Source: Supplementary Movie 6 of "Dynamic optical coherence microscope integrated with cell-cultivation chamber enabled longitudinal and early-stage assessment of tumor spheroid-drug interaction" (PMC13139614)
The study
The authors place a small culture chamber (37 °C, 5% CO2) under a dynamic optical coherence tomography (OCT) microscope and follow human breast cancer (MCF-7) spheroids given doxorubicin, tamoxifen (TAM) or paclitaxel at several doses, without any dye.

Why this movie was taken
It is one of a dose series of untreated and TAM-treated spheroids. This one received 0.1 µM TAM on day 5 of culture. Both panels are cut-away 3D renderings of the same spheroid, shifted to the image centre. Left: LIV, the variance over time of the OCT signal. Right: OCDS, how fast the OCT signal decorrelates. Both report motion inside the tissue: green is high, red is low. The static well-plate surface gives low LIV. One volume every 4 h for 100 h, 26 frames; the printed 0 hr is 2 h after drug addition. Imaged field about 1 × 1 mm; no scale bar.

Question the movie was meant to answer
Do the spheroid's size, shape and LIV and OCDS patterns change during treatment at this dose, and if so when and where?

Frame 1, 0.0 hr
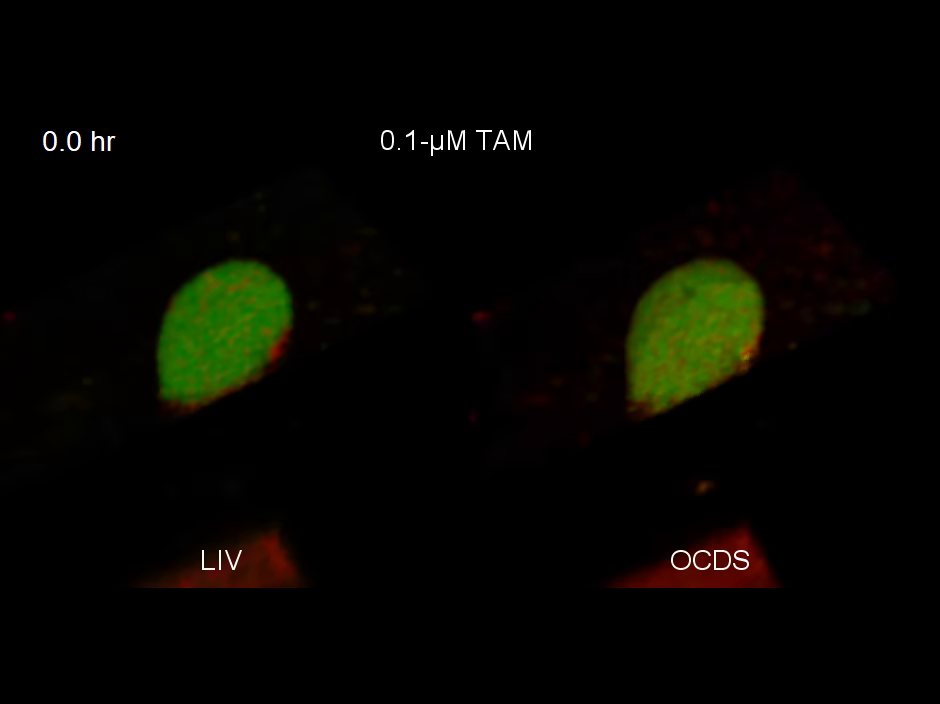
MCF-7 cells are estrogen-receptor-positive breast cancer cells, and in a spheroid they hold together largely through E-cadherin junctions. Oxygen and nutrients enter by diffusion, so larger spheroids often develop a quiet, starved core. In living cells, ATP-driven organelle transport and cytoskeletal remodelling keep the scatterers moving. LIV reports how strongly the OCT signal fluctuates and OCDS how fast it decorrelates, so both are indirect signs of activity rather than direct viability stains.

Tamoxifen competes with estrogen for the receptor. Its strongest metabolites bind far better than the parent drug [PMC4395096], but in patients they come mainly from the liver, so in this dish the weaker parent drug probably does most of the work. In MCF-7 monolayers 1 µM holds cells in G1, and lower doses slow growth less [PMC1976853]. In an earlier MCF-7 spheroid study, 10 µM damaged the spheroids while 0.1 µM looked like no drug, possibly because no estrogen was supplied for the drug to block [PMC10858208]. The test at 0.1 µM is therefore whether this dose does anything at all.

Two hours after dosing, the spheroid is compact, smooth-edged and slightly tapered. High LIV fills nearly the whole cut face, with only small scattered low spots, so there is no sign of an inactive core. OCDS is also fairly high but more mixed, so decorrelation speed varies locally. Low LIV is confined to a thin margin along one side, with a denser patch, possibly dying or loosely attached cells, though weak edge signal could contribute. With no pre-drug frame, this is an early-treatment baseline.

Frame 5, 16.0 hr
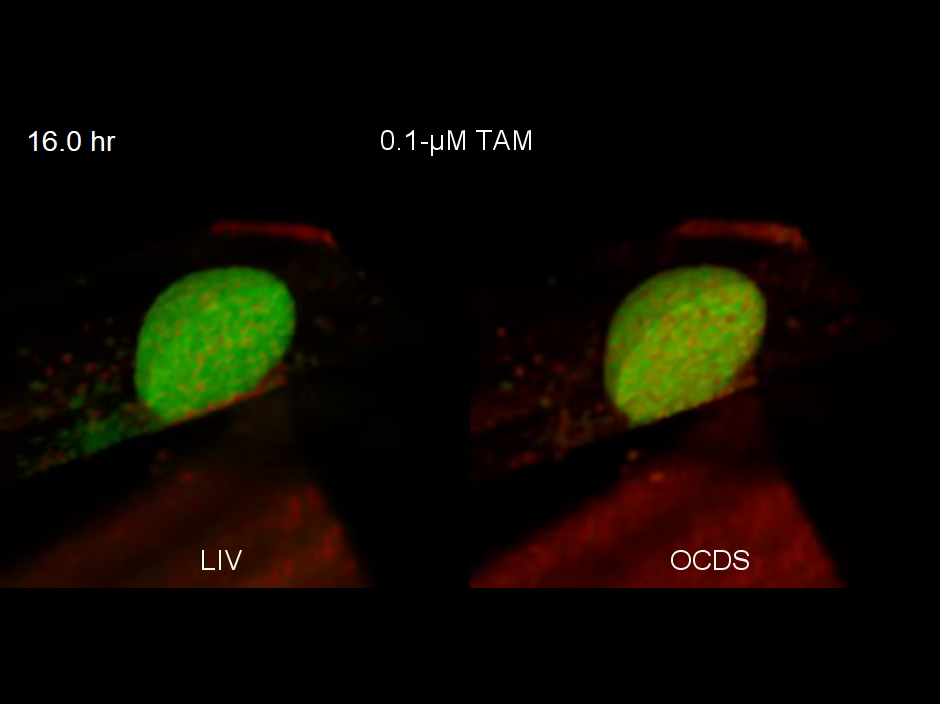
Over its first 16 hours in tamoxifen, the spheroid stays intact and active. High LIV still spans the cut face, and OCDS remains a fine mixture of fast and slower patches, with no quiet core or rim spreading inward. Low-LIV spots stay small and scattered and cover only about 2% of the spheroid at both 0 and 16 hours, so they show no decline. Receptor blockade would act mainly by changing gene transcription and slowing cell-cycle entry, which could leave organelle and cytoskeletal motion largely unaffected this early.

The spheroid appears 13–19% wider and its tapered end rounder. Nearly all of that gain, about 12–17%, arises by 8 hours, whereas even one-day doubling would allow only 8%, and the outline then almost stops changing. Settling, flattening or a changed cut position is therefore more likely than division for most of it. The untreated spheroid widens only about 4% in the same 8 hours, but with one spheroid per dose this early jump cannot be called a drug effect.

The dense low-LIV side patch is gone by 4 hours, which weakens my suggestion of dying cells, though a thin low-LIV margin persists. The fluctuating specks outside cannot be read as shed cells.

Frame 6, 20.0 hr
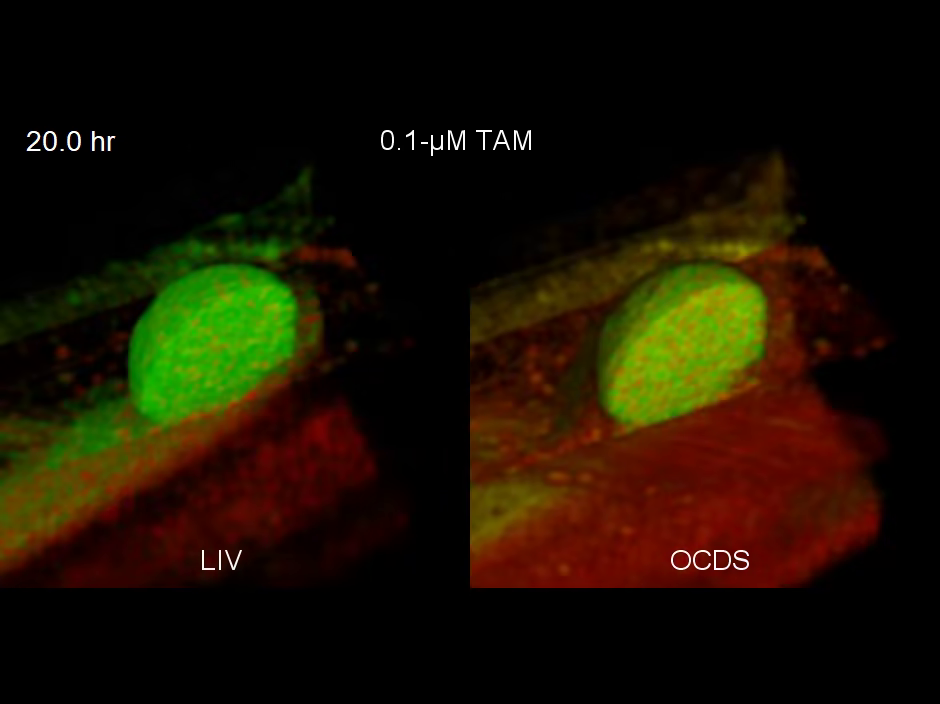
The spheroid's cells keep up their internal motion through 20 hours in tamoxifen, with no sign of a spreading loss of activity. High LIV still fills the cut face with few low spots. OCDS remains a fine mixture of fast and slower patches from edge to centre, which probably means that intracellular transport and cytoskeletal turnover continue even if receptor blockade is already slowing cell-cycle entry.

The outline is smooth and about 3–7% wider than at 16 hours. One-day doubling would give about 4%, so the step could be growth, but it is too small to separate from a shifted cut. The untreated spheroid takes a similar step of about 4–7% over the same four hours, so nothing here points to the drug.

The broad bands appearing around the spheroid within 4 hours are too extensive for cell outgrowth or shedding; a change in background signal or in the plate's position is more likely. The thin low-LIV margin is straight and runs slightly past the spheroid, so it is probably static plate surface rather than a layer of inactive cells.

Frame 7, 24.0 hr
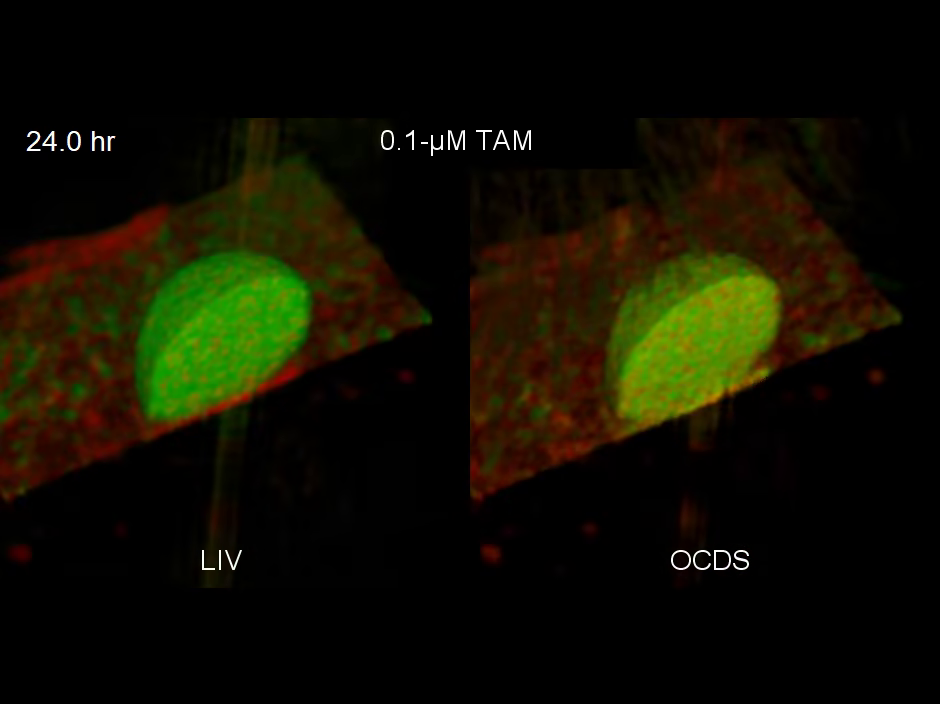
The spheroid remains cohesive and active about 26 hours after tamoxifen was added. High LIV fills the cut face, and OCDS stays finely mixed to the centre. The scattered low-LIV spots have shifted without merging into a core, so they may reflect local fluctuation or a slightly different cut rather than groups of cells shutting down. Receptor blockade could already be holding some cells in G1, but arrested cells still move organelles and remodel actin, so neither signal need fall.

The outline is at most marginally larger. Even with one-day doubling, four hours of proliferation would widen a spheroid by only about 4%, so this interval cannot show whether growth has slowed.

The broad surrounding bands have given way to a different mottled sheet while the spheroid is unchanged, supporting a background origin. The low-LIV strip under the spheroid's flat base still fits static plate, though its OCDS is intermediate, so some contacting cells may contribute.

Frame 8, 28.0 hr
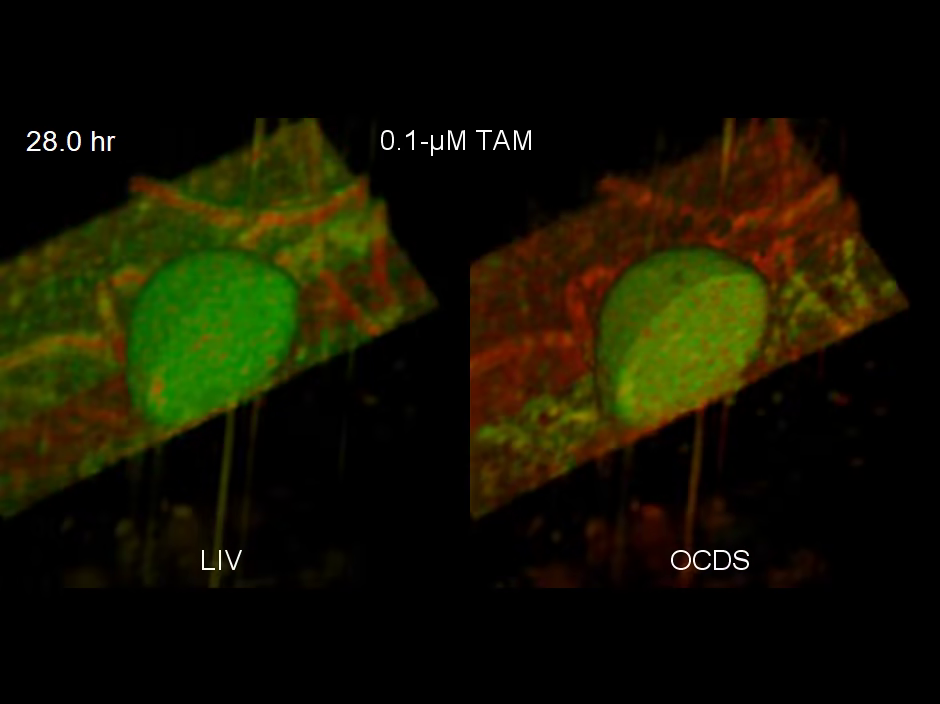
The spheroid keeps its cohesion and internal motion, with no clear response to tamoxifen over these four hours. High LIV still reaches the centre, and the outline is essentially the same size. A small cluster of low-LIV spots now sits near the spheroid's tapered lower end. It could be a few cells slowing down, but OCDS there stays fairly high, so it needs to persist before it counts as local injury.

The whole spheroid looks dimmer in both panels, but this is probably not slower intracellular transport. In earlier images from this method, brightness shows the strength of the OCT signal, and only the colour scale carries LIV or OCDS [PMC10858208]. On that scale the OCDS of the cut face hardly moves, so the light returned from the spheroid has weakened, while the speed of motion inside it has not clearly changed.

The base strip has lost much of its distinct low LIV. Static plate should not become more active, so added instability or a shifted cut probably contributes, and my earlier plate reading is less secure. The new ridges and bands around the spheroid spread far too widely in four hours to be migrating cells.

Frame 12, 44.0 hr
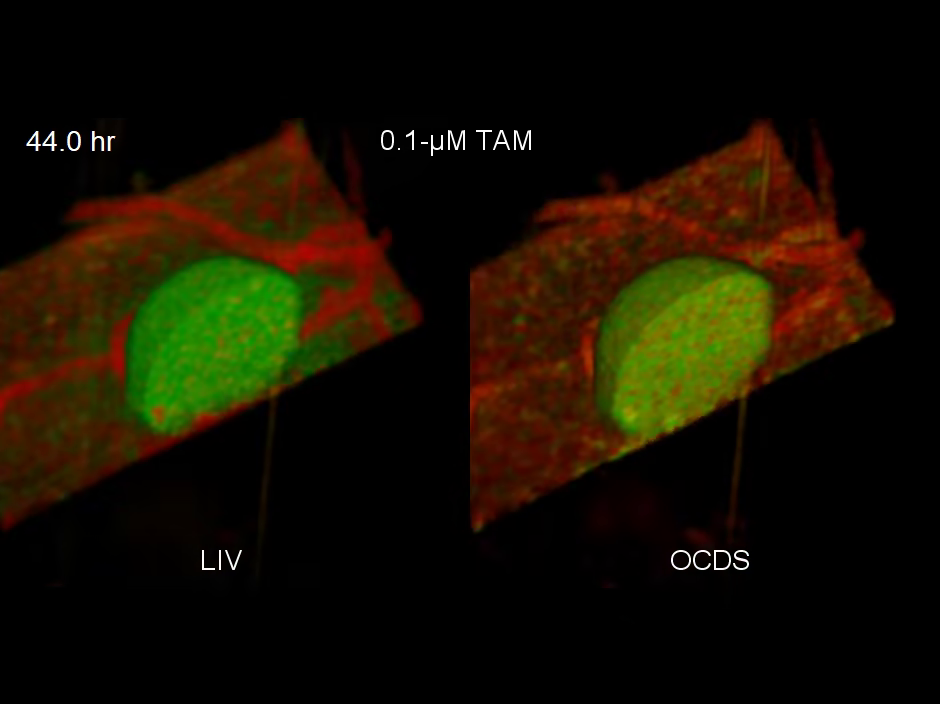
The spheroid stays cohesive and active to its centre 46 hours after tamoxifen was added. LIV remains high, with scattered intermediate spots. The dimming seen at 28 hours deepens at 36 and 40 and recovers by 44, yet the OCDS of the cut face stays nearly level throughout. The reflected signal therefore weakened and returned while intracellular motion kept its pace.

The low-LIV cluster at the tapered end now counts as recurrent: it is clearest at 32 and 36 hours, fades at 40 and returns smaller at 44. OCDS there is often high, so the cells may be making weak but rapid movements; altered local scattering is also possible. It does not spread inward, so it is not advancing death.

The outline is nearly unchanged over 16 hours, gaining about 2–4%, whereas one-day doubling would widen a sphere by roughly 17%. That fits slow net growth. The untreated spheroid gains equally little, about 3–6%, so the slowness is not a sign of receptor blockade.

The surrounding bands hold their broad course with low LIV after 32 hours, so static plate features now fit better than the changing background I proposed earlier.

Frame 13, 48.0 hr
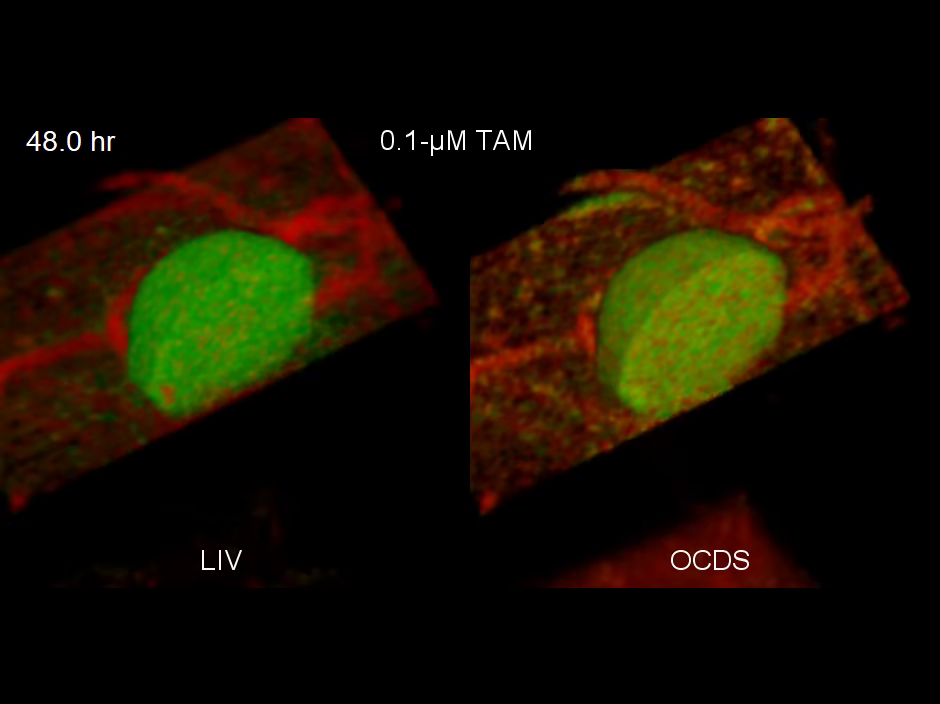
The spheroid stays cohesive and active to its centre 50 hours after tamoxifen was added. LIV is high across the cut face with only scattered intermediate spots, and OCDS remains finely mixed, so neither signal suggests a core losing motion.

The small low-LIV cluster at the tapered end keeps its place and roughly its size, while OCDS around it stays high. Its persistence favours a real local feature, such as a few cells with weak but quick movements or a pocket of different scattering, over a passing fluctuation. It still does not spread into its neighbours.

The outline looks about 4–7% wider, at or above what even one-day doubling allows in four hours. The plate features have shifted too, so a changed cut or orientation probably explains much of it. If the larger outline persists, growth becomes more credible. Receptor blockade may be slowing the cell cycle, but these frames cannot show that.

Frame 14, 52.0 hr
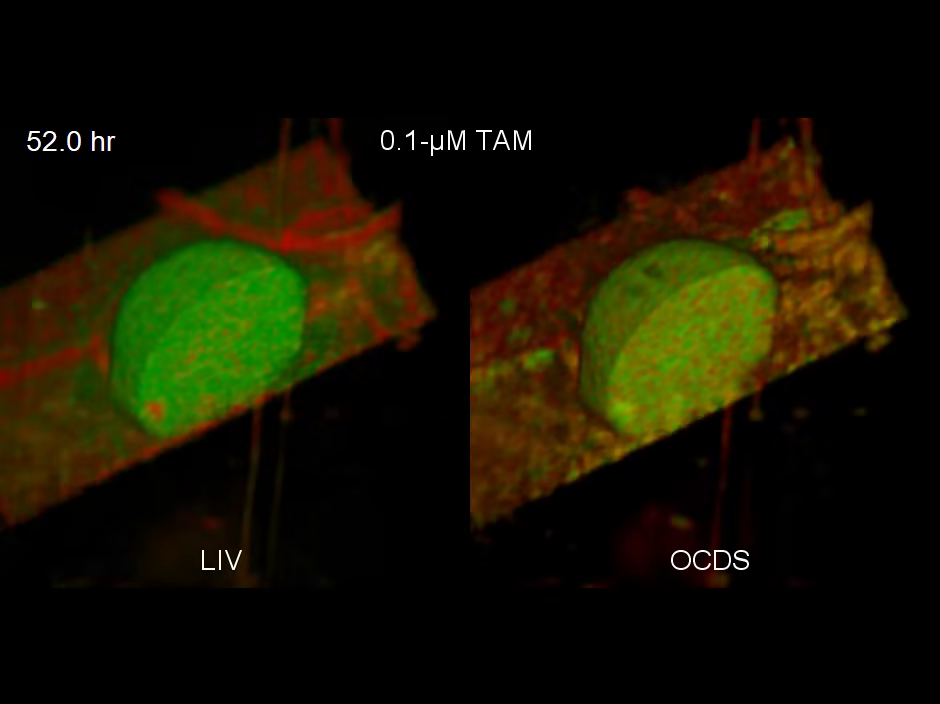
The spheroid's cells remain cohesive and in motion 54 hours after tamoxifen was added. LIV is still high to the centre, although intermediate spots form a slightly more visible network, and OCDS stays finely mixed, so no core or rim is losing activity.

At the tapered end, the persistent low-LIV cluster now coincides with a distinct high-OCDS spot. This strengthens the idea of a local pocket where the signal fluctuates weakly but decorrelates quickly. Small, rapid movements in a few cells could do this, as could weak scattering near the noise level, so it is not evidence of death.

The outline holds its 48-hour gain and widens again by about 5–7%. That makes some growth more credible, but the two steps together exceed the roughly 8% expected from one-day doubling over 8 hours, so swelling, flattening or a changed view must contribute. Plate OCDS has also risen, so small OCDS differences should not be credited to tamoxifen.

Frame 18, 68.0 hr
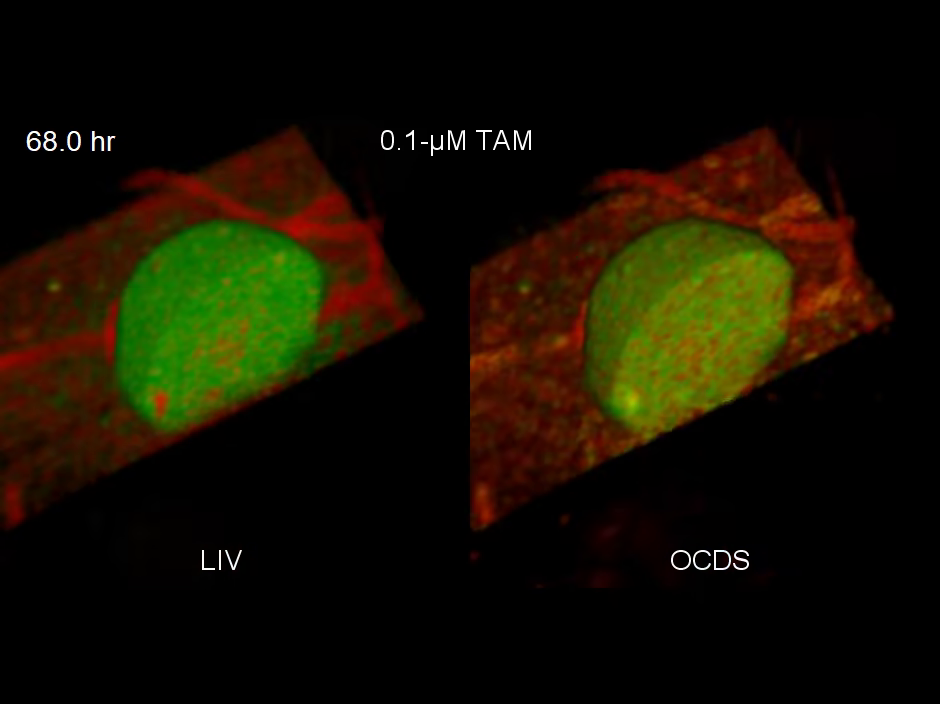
The spheroid is still cohesive and mostly active 70 hours after tamoxifen was added, but its centre may be starting to quieten. Intermediate- and low-LIV spots, previously scattered, are gathering in the middle of the cut face by 68 hours, and low-OCDS specks are also denser there, while the outer tissue keeps high LIV. Agreement between the two measures makes this more credible than earlier flickers. Limited oxygen and nutrient supply to a larger spheroid could slow ATP-dependent motion there. In the untreated spheroid, central LIV is also lowered by 68 hours, though OCDS is not yet, so most of the change probably belongs to growing rather than to the drug. A shifted cut remains possible, and this is not evidence of death.

The outline dips slightly at 56 hours, then enlarges gradually, ending about 5–7% wider than at 52. One-day doubling would give about 17%, so net growth is slow. The untreated spheroid enlarges by about 6% over the same 16 hours, so tamoxifen at this dose is not visibly holding growth back.

The tapered-end cluster weakens at 56 hours and returns, with high OCDS beside it, so it recurs in the same place without spreading.

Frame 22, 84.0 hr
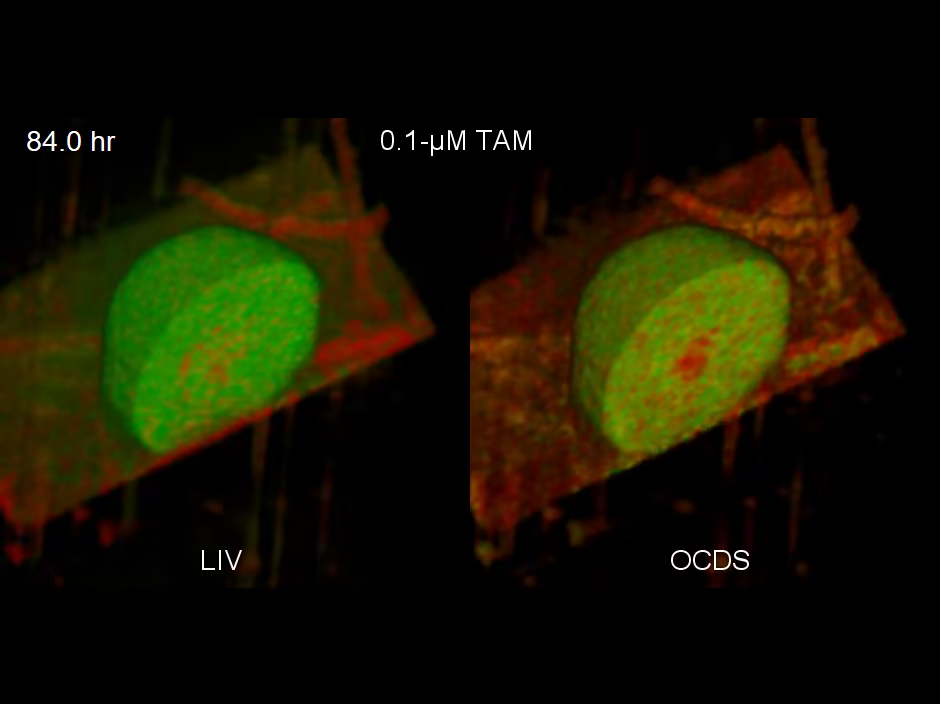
The spheroid now has a small, slow-moving core inside a still-active shell, 86 hours after tamoxifen was added. Low-OCDS specks gather into a compact central patch by 72 hours, and it persists and looks denser at 84. The patch outlasts abrupt signal swings in the plate, so a passing imaging change is unlikely. LIV is lowered over a broader, patchier central zone but not lost, so some fluctuation continues while the innermost motion slows. In other large spheroids, oxygen and nutrients run short beyond roughly 100–200 µm, reducing ATP for transport; that probably applies here.

The untreated spheroid also shows a slow centre from 72 hours, smaller and fainter at 84, so tamoxifen is not needed to make it. In earlier MCF-7 spheroids, untreated ones included, such centres matched dead cells in live/dead staining [PMC10858208]. Death is therefore likely in time, though this movie cannot say whether these cells are already dead or only quiescent.

The outline ends about 4–7% wider, well below the 17% of one-day doubling, although a tilted view adds uncertainty. The tapered-end cluster fades unevenly and is gone by 84 hours along with its high-OCDS spot, so it was not a lasting injury.

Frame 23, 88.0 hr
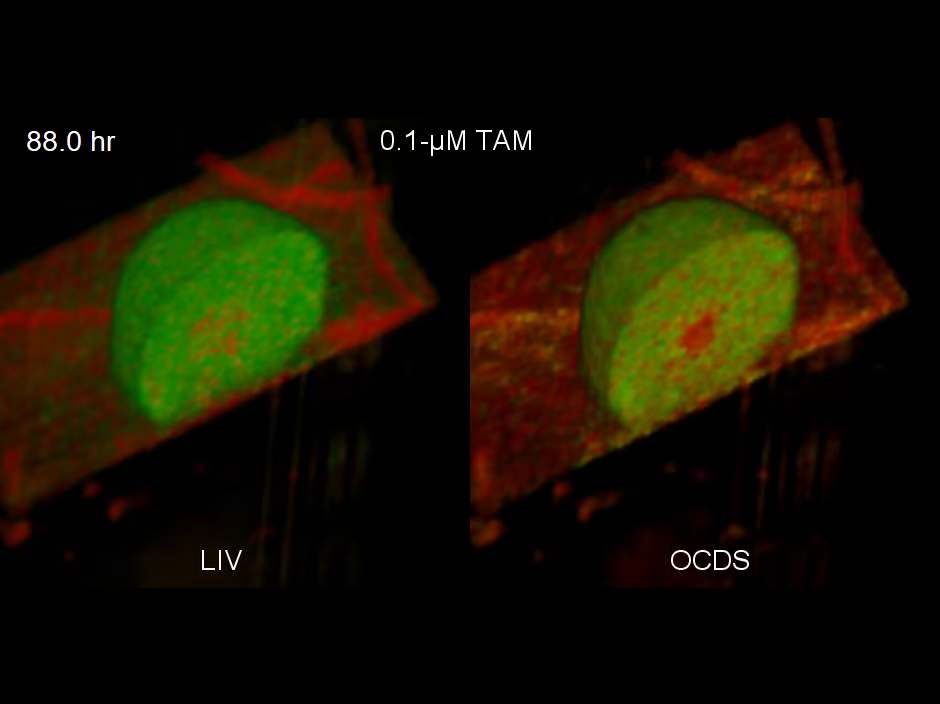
The slow-moving core persists and becomes better defined 90 hours after tamoxifen was added, while the surrounding shell keeps its motion. In OCDS, low patches that had a loose extension at 84 hours now form a fuller, compact centre. The low-LIV spots also gather more tightly over it, although high LIV still threads between them. The cells there are therefore probably losing fast movements before all fluctuation stops, as a falling ATP supply might cause, but slow drift of dead material could give a similar pattern.

LIV and OCDS on the plate fall over the same four hours while the shell stays high, so a uniform signal drop does not explain the core. Its central position, away from the medium, fits limited diffusion better than drug injury entering from the edge. The untreated spheroid's core also becomes clear by 88 hours, somewhat smaller than this one, which supports a cause that does not depend on tamoxifen.

The outline is essentially unchanged, too short an interval to show that growth has stopped.

